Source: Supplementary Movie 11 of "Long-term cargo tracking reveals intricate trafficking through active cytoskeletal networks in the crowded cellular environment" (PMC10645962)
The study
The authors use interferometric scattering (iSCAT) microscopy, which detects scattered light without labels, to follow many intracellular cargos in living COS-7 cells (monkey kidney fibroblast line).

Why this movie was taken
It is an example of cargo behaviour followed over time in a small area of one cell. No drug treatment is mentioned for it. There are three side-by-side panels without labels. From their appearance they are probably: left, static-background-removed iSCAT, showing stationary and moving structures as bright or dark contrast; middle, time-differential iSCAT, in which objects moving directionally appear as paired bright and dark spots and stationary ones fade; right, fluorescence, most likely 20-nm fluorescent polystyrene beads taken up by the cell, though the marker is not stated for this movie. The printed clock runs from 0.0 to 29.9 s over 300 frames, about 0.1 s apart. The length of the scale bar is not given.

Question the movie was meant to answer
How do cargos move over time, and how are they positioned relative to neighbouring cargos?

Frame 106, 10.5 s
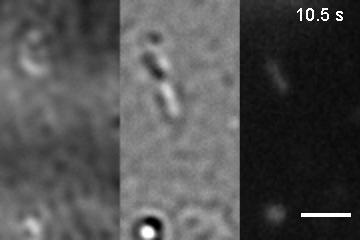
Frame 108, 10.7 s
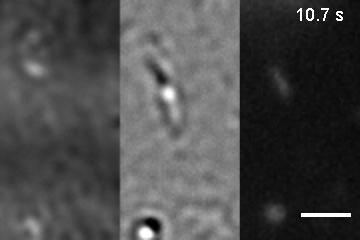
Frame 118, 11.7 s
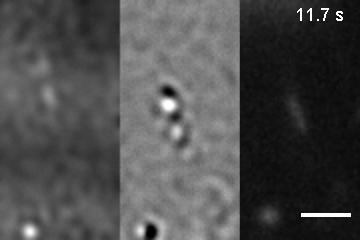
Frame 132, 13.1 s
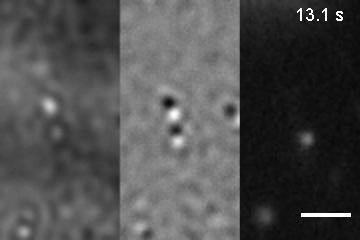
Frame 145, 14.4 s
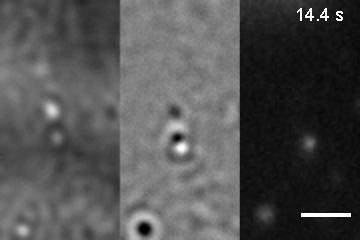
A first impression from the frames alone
Two neighbouring cargos depart in succession, keep about half a scale bar between them, and brake and restart almost together. Seen: the bead-loaded cargo leaves at about 10.4 s. The upper member slides out along nearly the same curve from about 11.1 s, and a third member stays. From 12.1 s two bodies are resolved about half a scale bar apart, and they slow to a near halt around 13.1-13.8 s and creep on with a similar gap. The follower was not tracked from about 11.7 to 12.0 s. Inference: a fixed obstacle should stop the leader first and the follower later, with the gap closing. Near-simultaneous braking at a preserved gap better fits a compliant link, a track that itself slides with both cargos bound to it, or a change affecting the whole track. The source study reports cargos moving in tandem, so tandem travel is not new in itself; the shared braking and restart is the point to test.

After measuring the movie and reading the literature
Paired cargos stop and restart together before separating
In one movie, one pair of neighbouring particles in a living cell stopped and started again once within about 0.3 seconds of each other, about 0.56 micrometres apart, before parting at about 15 seconds; the authors already describe this pair as a linked 'dimeric cargo' that comes apart.

The first reader saw two neighbouring cargos leave a cluster one after the other, travel in file and brake and restart together. The pixels show this once, in one pair. After correcting the offset between panels, the bead sits on the left member of the cluster and later on the front body. The left member's signal disappears first and the upper member's about 0.6 s later, while the third stays. The follower's identity rests on this bookkeeping and a short streak, not on a continuous track.

Once both are resolved, their centres stay 0.55-0.57 µm apart between 13.1 and 15.1 s. In that time they finish slowing, stand almost still near 13.5 s and creep on at about 0.12 µm/s. Fitted stop times differ by 0.1 s and restart times by 0.25 s, and the bead's fluorescence slows in the same interval, though it does not quite halt. The stationary third member and background exclude drift.

Some measurements cut against a strictly preserved gap. In the left panel it widens from 0.42 to 0.57 µm during braking. The differential panel gives 0.50-0.58 µm from frame 115, suggesting a filtering effect, but gives smaller values at frames 145-148. Averaging over about a second, unaligned between panels, hides lags below about 0.3 s, and the high speed correlation rests on few independent points.

An obstacle hitting the leader and then the follower does not fit: the gap does not close and the bodies stop in different places. A physical link is the best-supported alternative. It explains the steady spacing and the loss of coordination at 15.1 s, when the rear reverses and the front continues. A sliding track remains possible for the slow creep. No tubulin or membrane label is shown, so the link is inferred and its cause of failure untested.

The source had already reached this point. Movie 11 is titled 'Dissociation of a dimeric cargo', Supplementary Fig. 16 boxes this very pair, and the text says members of dimers move coherently and must be bound. Other figures plot dimers pausing and resuming and a dimer's spacing. In four other movies I did not track members separately; by eye, pairs stay together across a pause in two. What remains unplotted is this one stop and restart, and the rear's backward movement, which the caption calls a stall. A stretched tether letting go is possible but cannot be told from an opposing motor here.

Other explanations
(1) Track slides or moves with both cargos on it: about 18%. Fits the steady gap and small lag, especially the creep at 0.12 µm/s. Against: the front's initial run covers more than 1 µm, and the rear later reverses while the front continues. A moving track only during the creep, with the rear then detaching, is not excluded; no microtubules are imaged.
(2) Two unlinked cargos on one track responding to a shared local change, or coinciding by chance: about 12%. A single event with few independent time points cannot rule this out.
(3) Fixed obstacle stopping the leader, then the follower: about 3%. The gap should close and the rear stop later near the front's stop; neither is seen.
(4) Stage drift, focus change or averaging creating the coincidence: about 2%. Drift is excluded; focus was not measured. Averaging blurs timing but cannot move only these two bodies, and bead fluorescence shows the front's slowing independently.
(5) Rear body split from the leader: unlikely, since the upper member vanishes shortly before the follower appears, but the follower was not tracked through the interval.

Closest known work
Nearest, opened: PMC10645962 (the source). Same pair, called a dimeric cargo that dissociates, with coherent motion claimed for dimers in general. What is left as new is only the gap and speed trace for this one stop-restart and the rear's small reversal.
PMC9882315 (opened, passages): Woronin bodies/peroxisomes hitchhike on early endosomes in Aspergillus, with leading and trailing signals in kymographs; same kind of linked co-movement, but a fungus with a candidate tether and no shared-braking analysis in the passages read.
PMC6890474 (abstract only): RNA granules hitchhike on lysosomes through annexin A11.
PMC13015778 (opened, but the searched words gave no match; abstract used): proposes cargo co-migrating with moving microtubules, relevant to the sliding-track rival.
A 2017 COBRI study of 'correlated intracellular cargo transport' is cited in the peer-review file; not found in the search, not read.

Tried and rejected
Stage drift (third member and background stationary). Real gap opening from 0.42 to 0.57 µm while braking: judged doubtful because TD already gives about 0.50-0.58 µm from frame 115, not disproved. A membrane tubule joining the bodies, from the streak at frames 113-116: motion blur through temporal filtering is simpler; not tested. Fixed obstacle. Lag correlation as proof of coupling: too few independent windows. Repeated frames: frames 1 and 2 are near-identical at the file start; none in the event.

